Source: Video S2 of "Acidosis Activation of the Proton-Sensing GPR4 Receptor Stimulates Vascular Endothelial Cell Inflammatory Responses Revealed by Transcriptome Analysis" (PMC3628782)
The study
The authors ask how human vascular endothelial cells respond to the pH of their surroundings, and what part the proton-sensing receptor GPR4 plays. They compare primary human umbilical vein endothelial cells (HUVEC) carrying an empty control vector with HUVEC overexpressing GPR4, after treatment at pH 8.4, 7.4 or 6.4.

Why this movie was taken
It is one of six clips (two cell types, three pH values) from a flow chamber assay. Here a monolayer of HUVEC/Vector cells was kept for 5 h in medium at pH 7.4 (physiological pH), then placed in a parallel plate chamber. U937 human monocytic cells (1 million per ml) were passed over it for 5 min at a wall shear stress of 0.5 dyne/cm2 while video was taken. Single panel, transmitted light, no fluorescent marker described. The first clip of the set is described as 15 s long; the length of this one is not stated separately. No clock or scale bar; flow direction and frame interval are not given.

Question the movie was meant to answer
How do U937 cells behave as they pass over control endothelial cells treated at pH 7.4: do they pass by, roll or stay attached, and how many do each?

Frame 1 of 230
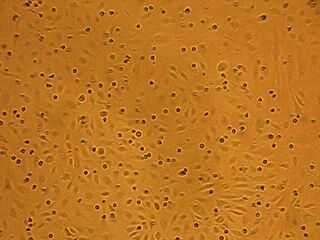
A monolayer of human vein endothelial cells lines the chamber floor, acting as a vessel wall against which U937 monocytic cells are being tested for capture. The endothelial cells are the flat, low-contrast shapes with faint oval nuclei, more elongated and aligned in some patches. The U937 cells are rounder and stand out in transmitted light as dark bodies with bright rims.

In other work, endothelial selectins catch passing leukocytes through fast-breaking bonds that allow rolling, and VCAM-1 and ICAM-1 then hold them through integrins such as VLA-4 and LFA-1. Inflammatory activation raises these endothelial molecules. GPR4 senses extracellular protons and signals partly through cAMP; these vector cells carry only their native GPR4, and pH 7.4 should stimulate it less than pH 6.4. An earlier study of such HUVEC found E-selectin, VCAM-1 and ICAM-1 protein only at basal levels after pH 7.4 (PMC3217975). This clip is therefore a baseline for adhesiveness, at a gentle shear of 0.5 dyne/cm2.

Roughly a hundred or more U937 cells already lie over the monolayer, mostly single, with a few pairs and small clusters, so perfusion is under way. Sharp, round cells probably lie close to the monolayer's focal plane, whereas fainter, striped profiles are probably faster or higher in the stream. Sharpness alone does not show attachment, and one frame cannot separate firm adhesion from rolling or passage.

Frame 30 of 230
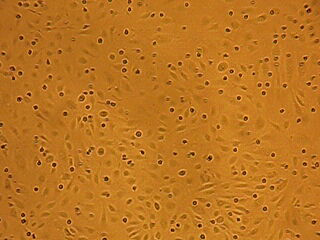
The U937 cells are mostly passing over the endothelium rather than being held by it. The endothelial shapes stay in place, while the small, dark round cells travel along straight, parallel paths, all in one direction, which sets upstream and downstream. Most cover about 0.7 to 1.4 diameters per frame, and similar numbers stay on view, so inflow roughly matches outflow.

A few bodies do keep their place. The clearest is a bright-rimmed round cell near the centre of the monolayer, a candidate for firm adhesion. Several larger, paler round bodies also stay, but are probably rounded endothelial cells and should not be counted as captured monocytes.

One small dark body, about half as wide as a U937 cell, glides past a large, pale rounded body at a constant pace, about a third of a typical cell's. Its size suggests a fragment carried in the slow fluid next to the wall, not a rolling monocyte.

The likely explanation for the passage is that unstimulated endothelium at pH 7.4 displays too little selectin, VCAM-1 or ICAM-1 to stop most cells, even at this gentle shear; the molecules are not visible here. Very brief contacts could still be missed.

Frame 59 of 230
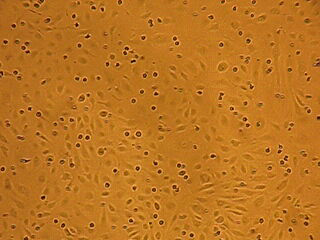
The U937 cells are being carried over the endothelium by the flow, almost unhindered. Individual cells follow straight, parallel paths from the upstream to the downstream edge. Those followed keep a nearly constant pace, a little under one to about one cell diameter per frame, with no visible stops. One small group crosses the region together with two neighbours keeping station, as cells sharing a fluid layer would.

Selectin-mediated rolling is usually slower and jerky. If this clip runs like the first of the set, which lasts 15 s, these cells travel on the order of 10 diameters per second, which fits free near-wall transport better; modest speed differences probably reflect height above the wall, though brief contacts could be missed.

The bright-rimmed central cell remains fixed while another U937 cell moves up beside it without slowing, which strengthens its case as firmly attached. It shows that this flow leaves the occasional bound cell in place, so capture is probably limited by sparse endothelial adhesion molecules.

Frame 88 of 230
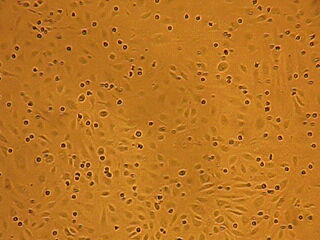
The endothelium still lets the U937 stream pass, but two encounters briefly disturb it. The cell that had drawn up to the fixed, bright-rimmed one loses about half its speed for two frames as it touches and slides over it. It then leaves about one and a half times faster than it arrived, holds that pace along the same line, and by now has nearly left the field. A lasting gain in speed fits a cell lifted over an obstacle into faster fluid, which can explain the dip as well; a short-lived bond between the two cells could add to it.

A second U937 cell, entering the patch of elongated, aligned endothelial cells, drops from about 0.7 to about 0.2 diameter per frame for three or four frames, then regains its pace. This is the kind of brief hold that one or a few weak tethers could give, although catching on an uneven surface would look the same.

Other cells travel straight at roughly 0.7 to 1.2 diameters per frame, each fairly steadily. Height above the wall probably explains the spread. One touching pair drifts apart as it moves downstream, so those two were probably neighbours in the stream rather than bound together.

The fixed cell stays, as does a second, oval bright-rimmed body, which may be rounded endothelium. I see no lasting new arrest, consistent with low adhesiveness at pH 7.4.

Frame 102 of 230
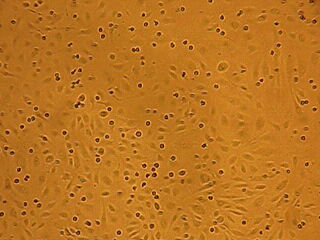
The U937 cells are still being carried over the endothelium as near-wall traffic, but the endothelium holds one of them for a moment. That cell slows from about 0.6 diameter per frame almost to a stop, creeps for some five frames while a faster cell overtakes it, and then moves off at its former pace. At about 15 frames per second the hold lasts roughly a third of a second. A few weak bonds that soon break would do this; snagging on the cell surface is the alternative. A second cell, near the downstream edge, slows from about 0.8 to 0.2 diameter per frame at nearly the same time and leaves the view still creeping.

The other cells move evenly. Two neighbours that start about one and a half diameters apart separate quickly, one moving about 0.7 and the other 1.3 diameters per frame. A touching pair also drifts apart. Cells at different heights in a shear gradient would do this. One slow cell, about 0.6 diameter per frame, crosses the edge of a rounded body in the monolayer without pausing.

At 0.5 dyne/cm2 in a watery medium, a cell near the wall should travel roughly 100–250 µm/s. If the clip lasts 15 s and U937 cells are about 13 µm wide, the usual speeds match, whereas selectin rolling is usually several times slower.

The fixed central cell holds, and several cells pass within about two diameters without joining it. A dark oval body below it also stays put, but its identity is uncertain.

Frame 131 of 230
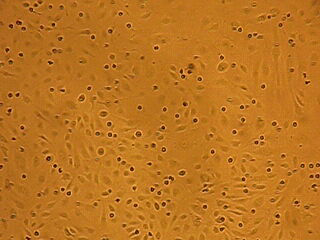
The endothelium holds a second candidate U937 cell that I overlooked. This small, dark, slightly pointed cell lies upstream of the oval bodies below the central cell. It was already there at the start of this interval and does not move, so this is continued attachment rather than new arrest. It is slightly smaller than most passing cells, yet fits a monocytic cell better than the larger, paler rounded bodies do; only its immobility suggests adhesion.

The endothelium also delays one passing cell. In the upstream part of the monolayer a U937 cell drops to about a third of its pace for three or four frames and then moves on, probably after a brief, weak contact.

Several cells pass close against the central bound cell, and none remains beside it. One that meets it head-on slows by about 40% as it slides around, then leaves about 40% faster than it came, as if lifted into quicker fluid. A touching trio travels on as a unit at a near-steady 0.9 diameter per frame, so those cells may stick to one another better than to the endothelium. A dark, blurred clump, apparently the same one across the field, covers about five diameters per frame, probably because it rides higher in the stream; this supports height as the source of speed differences.

Capture at pH 7.4 therefore looks rare but real, probably at isolated adhesive endothelial sites. I still see no sustained rolling.

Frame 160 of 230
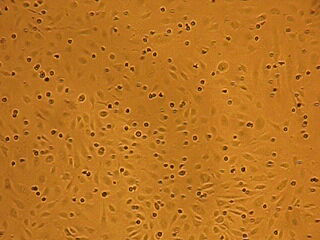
The passing U937 cells are slowed and turned aside by the bound cell, but neither it nor the endothelium keeps them. One cell runs into the upstream side of the central bound cell, loses up to half its speed over three frames as it slips around the flank, and leaves about 40% faster than it arrived. Collision lifting it into faster fluid explains both parts; a bond between the cells, if any, broke at once.

Raised parts of the monolayer give no such braking. A star-shaped clump of U937 cells crosses about half the field at a steady 1.3–1.4 cell diameters per frame. A second clump at about the same pace passes the edge of a large, pale rounded body without slowing. A tight pair travels more slowly, about 0.9 diameter per frame, but just as evenly over the elongated, aligned endothelial cells.

Repeated selectin bonds would be expected to make that motion slower and uneven. The clumps probably move faster because they reach higher into the shear gradient. They stay together while crossing, so these U937 cells hold to one another, perhaps since before perfusion, yet not to the endothelium.

The central bound cell remains, and the second candidate also appears to stay. I see no new arrest, so adhesive sites on this pH 7.4 monolayer probably remain sparse.

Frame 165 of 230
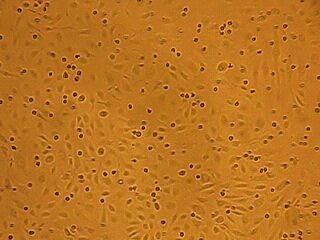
The endothelium is holding back one U937 cell at the upstream edge of the monolayer. The cell entered just before this interval and now creeps at roughly one sixth of a diameter per frame, about a fifth of the typical pace. Other cells have taken almost the same lane at normal speed, so the surface there does not slow everything. The cell is probably on short-lived tethers, as in brief rolling, though catching on an endothelial edge is possible.

Elsewhere the flow is bringing U937 cells into contact with each other. Over the aligned endothelial cells, a trailing U937 cell moving about 1.2 diameters per frame catches a leader moving about 0.9. They start about two diameters apart and end touching or slightly overlapping, with no clear stop. Different heights in the shear gradient would produce this, and the slight overlap fits one cell riding partly above the other. I therefore qualify my suggestion that clumps formed before perfusion: some pairs are chance encounters during flow, and contact alone does not show that they stick.

The star-shaped clump passes over a large rounded body in the monolayer at a nearly unchanged 1.3–1.4 diameters per frame, so it is probably not gripping that surface. The central bound cell stays, with another now against its upstream side. Earlier such neighbours moved on, so this is not yet capture.

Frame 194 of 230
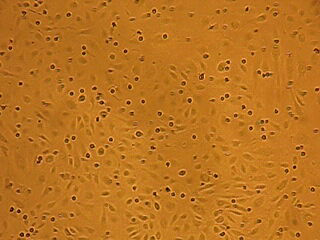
The endothelium at the upstream edge lets go of the U937 cell it had slowed, then slows another at nearly the same spot. The first creeps for a few more frames and then moves off at about 0.6–0.7 diameter per frame. Later a second cell enters, crawls at about 0.2 diameter per frame for some ten frames, roughly 0.7 s at 15 frames per second, and is released to about 0.7. A third cell crosses the same lane between them at full pace. Two slow passages at one place hint at a small adhesive patch that makes weak, short-lived bonds; a rough endothelial edge is the alternative. Neither cell is captured.

Elsewhere the U937 cells slide past one another, which strengthens the view that many apparent pairs are chance meetings. On the downstream side of the monolayer, a cell moving about 1.2 diameters per frame catches a neighbour moving about 0.8, draws alongside and edges ahead, with neither visibly changing pace. Another U937 cell keeps a nearly constant 0.9 diameter per frame for about 20 frames, crossing a faint, rounded endothelial cell on the way, so most of the endothelium is probably exerting little or no drag through receptors.

The central cell remains bound, and the neighbour that lay against its upstream side has gone: another encounter without capture. The second candidate stays too. I see no new arrest, consistent with adhesive sites being rare at pH 7.4.

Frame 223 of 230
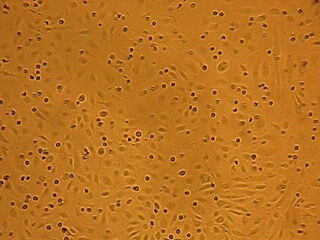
The endothelium is still failing to hold the U937 cells, even those nearest raised parts of the monolayer. The pair beside the large, pale rounded body leaves at about 1.4 diameters per frame, and one draws level with a slower cell ahead. A compact clump then passes that body's edge at a near-constant 1 diameter per frame, without the stuttering expected from repeated selectin bonds. These tracks again fit free, near-wall transport.

The central cell remains bound, now with several U937 cells crowded close by. One that reached it shortly before slowed by about a fifth for two frames and then left faster than it came, the same sign of being pushed up and over; earlier neighbours were carried off too, so the crowd is not yet capture. The second, smaller candidate keeps its place as well, with a passing cell now lying against it.

Near the clip's end, the pattern is overwhelmingly passage, with no sustained rolling or new arrest, and with one convincing and one probable attached cell. This monolayer probably presents few functional adhesion sites after pH 7.4. Whether acid acting through GPR4 raises that number needs the companion clips.

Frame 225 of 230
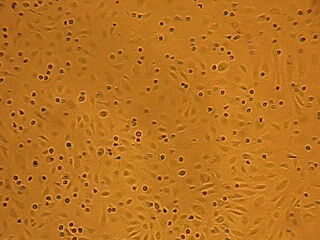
The U937 cells still cross the endothelium without being captured, and the crowd around the bound central cell proves to be passing traffic. The central cell stays fixed while most of those neighbours are carried downstream. The one now touching its flank appears to have lain just upstream and drifted in at about 0.9 diameter per frame, so contact with a bound cell still has not secured another.

Upstream, a close trio crosses a large rounded body in the monolayer. Two of its cells cover about 2 diameters per frame, and the third about 3, so it pulls ahead. They were probably neighbours in the shear gradient rather than bonded cells, and their speed suggests they rode above the surface and hardly tested its adhesiveness. A slower cell nears another rounded body at a steady 0.9 diameter per frame; whether it touches is unresolved. Two frame intervals are too short to exclude brief tethering, but nothing indicates new arrest.

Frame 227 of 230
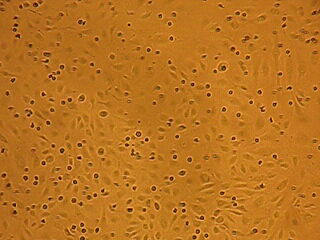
The flow carries U937 cells off and over the very structures most likely to catch them, and the endothelium still holds none of the newcomers. The cell that touched the flank of the fixed central cell has already moved on by nearly two diameters. It covered about 0.9 diameter in each frame, so contact brought no detectable pause.

The slower cell noted upstream of a rounded body now lies directly over it, having kept its 0.9 diameter per frame. That answers whether their paths meet, though not whether the membranes touched. It was not stopped, and selectin tethers would be expected to slow it.

A touching pair farther downstream of the inlet side splits at about 2.2 and 3.3 diameters per frame. Such fast cells probably ride well above the wall and were neighbours only by chance.

The central cell remains the one convincing attachment and the smaller dark cell below it a probable one, consistent with sparse adhesion sites at pH 7.4, although two frame intervals cannot exclude very brief bonds.

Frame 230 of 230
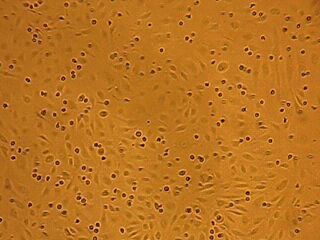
The endothelium ends the clip as it began, letting U937 cells pass even when they meet a bound cell or a raised part of the monolayer. One cell comes up from upstream, slides along the flank of the fixed central cell and emerges downstream, covering about 0.9 diameter in every frame. The cell that lay over a rounded body has left it without pausing, and another crosses a second such body just as evenly.

The slowest cell I can follow here moves about 0.5 diameter per frame, and one at twice its speed catches it from behind until they touch. The slow cell could be in weak endothelial contact, but its even pace fits travel very near the wall equally well.

Overall, passage dominates. A few cells were slowed for a fraction of a second and released, but there was no sustained rolling and no new arrest. One cell is convincingly attached and a second, smaller one probably so. Functional adhesion sites are probably sparse at pH 7.4, though the movie does not show the molecules. A role for GPR4 can only be judged against the companion clips.

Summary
HUVEC/Vector cells line the chamber floor like a vessel wall, and U937 monocytic cells are carried over them at 0.5 dyne/cm2. Capture would require adhesion molecules on the endothelium to bind partners on the U937 cells quickly enough to resist the flow. In other work, selectins support rolling, VCAM-1 and ICAM-1 support firm arrest, and all three endothelial molecules tested in such HUVEC (E-selectin, VCAM-1, ICAM-1) were only basal after pH 7.4 (PMC3217975).

From frame 1 to frame 230 (about 15 s, if this clip matches the first of the set), the monolayer stayed in place while more than a hundred U937 cells were in view at any time and were continually replaced. They moved in one direction, mostly at an even 0.5–1.4 cell diameters per frame, with some faster. Differences in height above the wall probably explain the spread. Pairs separated and faster cells overtook slower ones. About six of roughly 500 cell tracks slowed strongly for about 0.2–0.7 s, and none of these cells was seen to arrest. One bright-rimmed central cell stayed fixed throughout; cells that met it head-on slowed, then left faster than they came. The endothelium therefore behaved as a weakly adhesive surface, probably with few functional adhesion sites.

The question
Almost all U937 cells pass by; at least 430 could be tracked across the middle of the field. None rolled for long, and none arrested. A few made brief slow passages: over the aligned endothelial cells (frames 69–73), in mid-field and near the downstream edge (frames 90–97), upstream (frames 117–120), and twice at one spot on the upstream edge (frames 160–168 and 183–193). These are probably short-lived tethers, though snagging on the surface is possible.

One cell is convincingly stationary from frame 1 to frame 230, although it looks slightly larger than the passing cells, so its identity as a U937 cell is likely rather than certain. A second, smaller one also never moves and is probable. Three dark oval bodies at one upstream corner stay put too, but could be rounded endothelium.

The movie answers the question for passage and arrest; exact counts and tethers shorter than a frame or two are not resolved. In the companion clips, the same tracking found brief slowing about as rarely over vector cells after pH 8.4, more often after pH 6.4, and many slow or arrested cells over GPR4 cells after pH 6.4. That fits acid acting through GPR4 to raise adhesiveness, but it is one clip per condition.

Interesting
1. The fixed central cell did not recruit others. Four cells that met it (frames 60–63, 115–118, 134–138 and 218–222) lost about a fifth to a half of their speed, then left roughly 1.3–1.6 times faster than they arrived. They were probably lifted into faster fluid. In other work, bound leukocytes can capture newcomers through L-selectin and PSGL-1, and U937 cells carry PSGL-1 (PMC6770432); here that route may be weak or absent. Confidence is moderate, as only one bound cell was tested. Side-view imaging, with and without L-selectin and PSGL-1 blocking antibodies, would separate collision from bonding.

2. Two cells crept over the same spot at the upstream edge, while others crossed that lane at normal speed. A small adhesive patch is one explanation, an uneven endothelial edge another. Confidence is low, with two cells. Mapping E-selectin and VCAM-1 on the same field after the flow run would test it.

3. Some U937 groups crossed intact (the star-shaped clump, frames 160–165), while many apparent pairs separated. Some cells may truly stick together, which could distort adhesion counts. Confidence is moderate. Imaging the suspension before perfusion, then repeating with integrin-blocking antibody or gentle dissociation, would separate bonding from chance encounters.

